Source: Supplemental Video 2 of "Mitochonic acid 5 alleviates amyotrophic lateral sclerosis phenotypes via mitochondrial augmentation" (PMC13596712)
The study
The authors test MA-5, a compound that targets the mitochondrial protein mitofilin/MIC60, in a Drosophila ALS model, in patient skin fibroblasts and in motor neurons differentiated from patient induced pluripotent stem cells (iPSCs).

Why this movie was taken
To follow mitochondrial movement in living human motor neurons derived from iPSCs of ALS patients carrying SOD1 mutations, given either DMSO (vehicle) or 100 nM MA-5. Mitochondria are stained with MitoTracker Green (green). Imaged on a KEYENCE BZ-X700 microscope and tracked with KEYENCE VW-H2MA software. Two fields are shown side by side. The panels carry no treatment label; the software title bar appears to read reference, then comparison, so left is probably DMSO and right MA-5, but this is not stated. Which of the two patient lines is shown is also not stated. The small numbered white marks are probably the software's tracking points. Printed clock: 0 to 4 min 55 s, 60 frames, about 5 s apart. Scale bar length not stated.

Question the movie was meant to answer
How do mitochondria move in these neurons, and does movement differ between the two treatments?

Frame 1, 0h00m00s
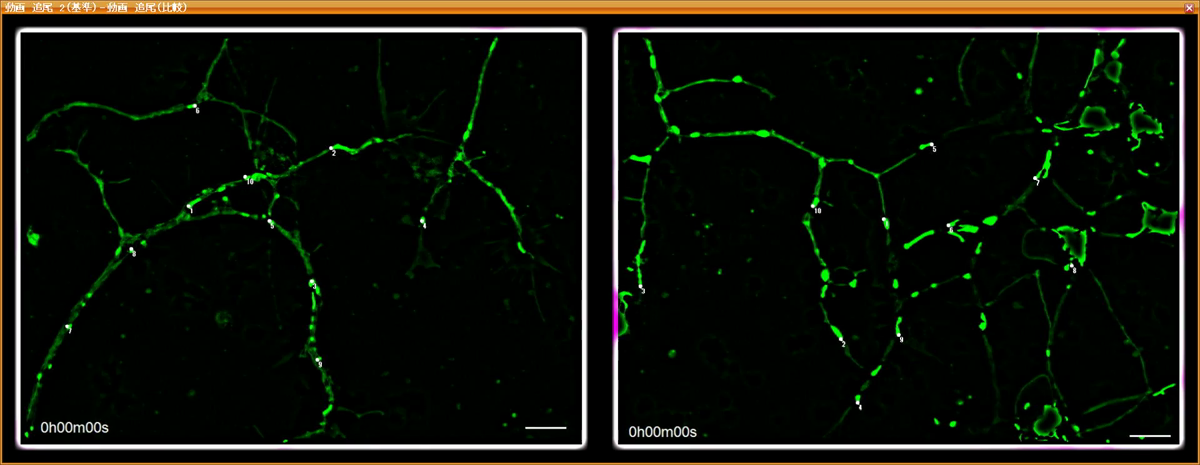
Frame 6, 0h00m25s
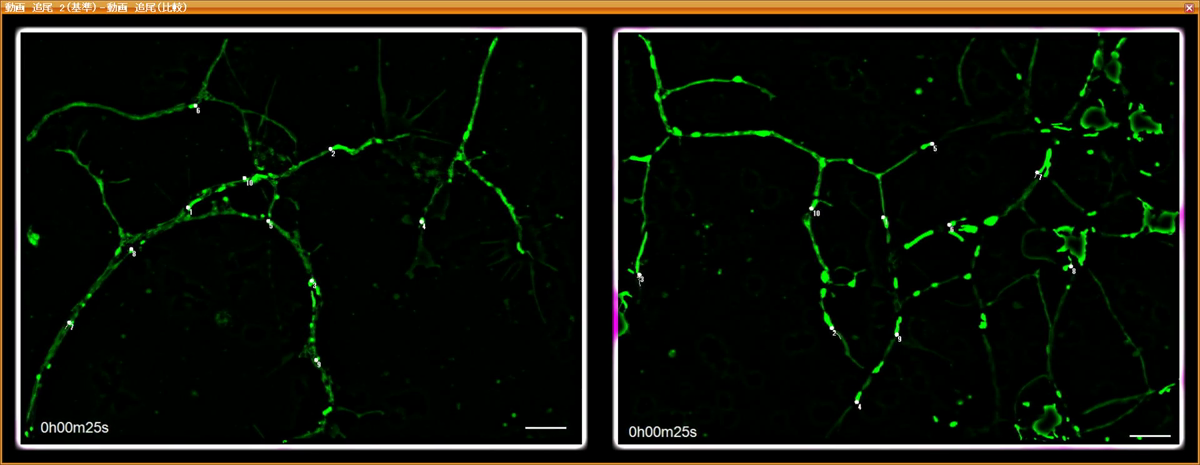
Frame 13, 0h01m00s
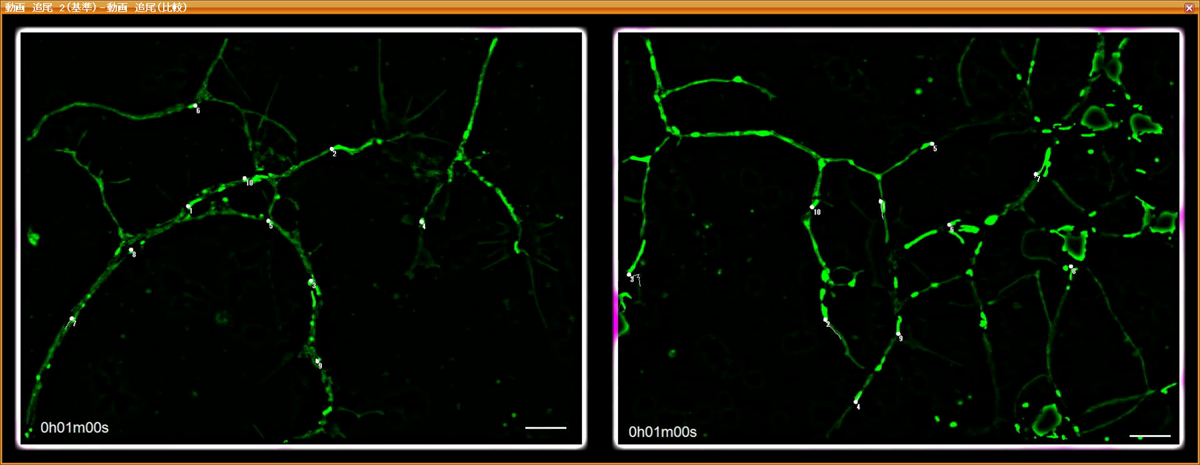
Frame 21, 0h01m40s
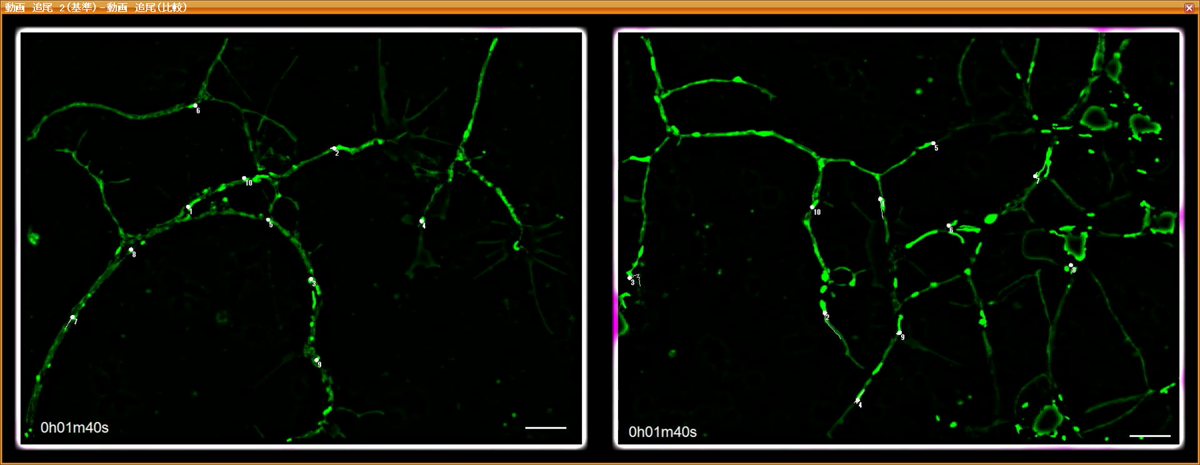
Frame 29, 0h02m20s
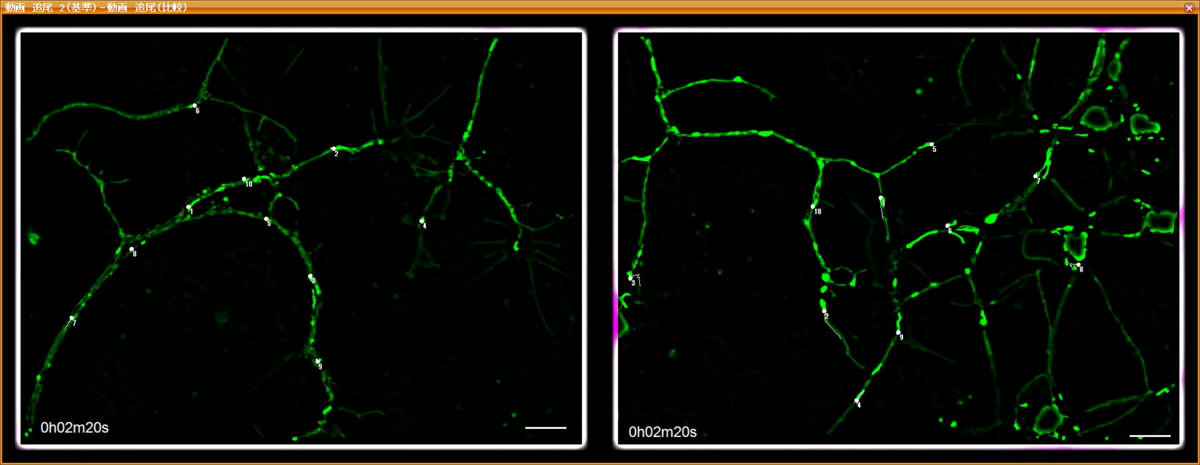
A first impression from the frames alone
Smooth cell-body outlines strengthen while mitochondria fade, possibly MitoTracker Green redistributing. Seen: beside the mitochondrial cluster near point 8, a faint D-shaped outline becomes a smoother, stronger closed band by the last third. A lens-shaped outline becomes clear beside the neighbouring cell, and faint sheet-like edges appear near the neurite of point 1. Bright mitochondria and separate spots dim over the same time. Known: MitoTracker Green mainly labels mitochondria, so a smooth closed contour is not the expected pattern. Inference: dye may be moving from mitochondria to the plasma membrane, ER or nuclear envelope, as mild depolarisation or light damage could cause. Long thin mitochondria pressed around a nucleus, or a slow focus change, could look the same. If dye is leaking, motility and morphology were measured under stress, and signal loss is not only bleaching. The notes mention bleaching, not this opposite change.

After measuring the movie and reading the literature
Cell outlines brighten while stained mitochondria fade
In one field of living nerve cells the smooth outlines beside two or three cell bodies roughly double in brightness over five minutes while the dye-stained mitochondria fade, but the movie cannot tell a small change of focus or cell height from dye leaking onto other membranes.

Mitochondria in these neurons were stained with MitoTracker Green, which should mark little else. In the right-hand field (probably MA-5, unlabelled) several cell bodies also carry a smooth outline, and the first reader saw these strengthen as mitochondria faded.

The tests that would settle the cause (raw z-stack, membrane marker, light-dose series) cannot be run on this movie, and a timing test came out against dye transfer.

The brightening itself is real. Of four outlines in one field, two rise clearly: the D-shaped one 2.0-2.2-fold and the lower cell's 2.4-fold. The lens outline also rises but has mitochondria sliding along it, and the fourth rises only by eye. All five measured mitochondrial clusters lose 9-25%. Three of three neurites near the D change by 9-19%, so display gain did not simply increase.

Why is undecided. I now put a slow change of focus or cell height narrowly first (about 42%). Spots around the D become slightly sharper late, the lens upper edge narrows, some mitochondrial rings shrink, background structures fade, and faint structures brighten most on the cell-body side of the panel. Against it, the D doubles without changing width, the lower outline widens, neighbouring neurites stay almost flat, and the outlines begin to rise at different times, frames 10 to 21.

Dye moving from mitochondria to cell membranes is next (about 38%). It fits the opposite changes and the smooth contour, and the amount lost by the cluster could cover the D's gain. But that cluster fades twice as fast before the D's rise begins as after, and once slow trends are removed the two are not anti-correlated (+0.22). Light damage and depolarisation are untested. Image processing is less likely (about 12%): a simple model gives at most a 15% rise against 120%, though the true filter is unknown. Mitochondrial fragmentation largely vanished with a brightness-scaled threshold.

It does not repeat. Video 3 shows no comparable outline and its focus changes; Video 1 shows flies; the left field has no matching cell bodies. No MA-5 effect can be inferred.

The source paper reports only velocity; I read its relevant text, the Figure 3 legend and Supplemental Figures 1-4, but the Figure 3 image was unavailable. The nearest paper, PMC8161535, already shows light-induced swelling with MitoTracker Green and photodamage-induced spread of MitoTracker Red. At most this is a new instance of that caveat.

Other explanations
1. MitoTracker Green moving from mitochondria to plasma or other non-mitochondrial membrane, about 38%. For: opposite changes in the same cells; 2 of 4 outlines double; smooth even contour; nearby neurites flat. D's rise in integrated ridge (about 8,000 units) is less than its cluster's loss (about 17,000), so the amount is possible (inference). Against: the cluster loses signal twice as fast before the D's onset as after (-743 vs -362 units per frame), and after removing the slow trend, cluster and outline are not anti-correlated (+0.22; the raw -0.88 only reflects two opposite trends). D's dark interior rises only 2 to 3 units, too near the 8-bit step to read. No repeat. Mechanism (light damage, depolarisation) untested.
2. Haze-removal or contrast processing, about 12%. For: black halos show processing. Against: in a simple model a 40% mitochondrial loss raised the far wall by 15% at most against 120% measured; the real filter is unknown.
3. Outlines are long mitochondria or mitochondria moving in, about 5%: true for part of the lens; D is smooth and complete at frame 1.
4. Membrane change such as ruffling or swelling, about 3%: D does not change size.

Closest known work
PMC8161535 (opened, passages): nearest. Same: mitochondrial dyes under repeated light; MitoTracker Green shown with light-induced swelling; MitoTracker Red cells develop 'a non-specific reticular background', and later signal loss is attributed to photodamage-induced dye diffusion plus bleaching. Differs: structured illumination, non-neuronal cells, reticular rather than cell-outline signal, leak described for Red, not Green. Left as new, if dye transfer were right: Green, human motor neurons, smooth cell outline.
PMC13030966 (opened, passages): MitoTracker dyes including Green pass from astrocytes to neurons without mitochondria; surface-associated dye not excluded. Not light-driven.
PMC10679866 (opened, passages): thioflavin T plus light depolarises mitochondria; dye leaves to nucleoli.
PMC9599583 (opened, passages): probe migrating between mitochondria and nucleolus with potential.
PMC6383331 (opened, passages): charge-held probes leak when potential falls, reaction-based MitoTrackers should not; partly against leakage here.
PMC12213397, PMC6009383 (abstracts only): MitoTracker Green exported by P-glycoprotein; CMXRos photosensitises loss of potential.

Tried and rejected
Panel drift: rejected. Panel-wide gain change: rejected, 3 of 3 neurites nearly flat. Gross defocus of the right panel: not supported. Haze subtraction alone: too small in a simple model. Global step at the D onset: none at frame 21; the one registered step is at frame 26, 0.27 px. Outline rise tracking cluster loss: not supported after detrending (+0.22). Mitochondrial fragmentation: rising counts at fixed threshold mostly disappear with a scaled threshold. Upper-right ring: fit too noisy. Video 3: confounded by focus; a neurite judged by eye to defocus there widens 1.56 to 2.55 px.

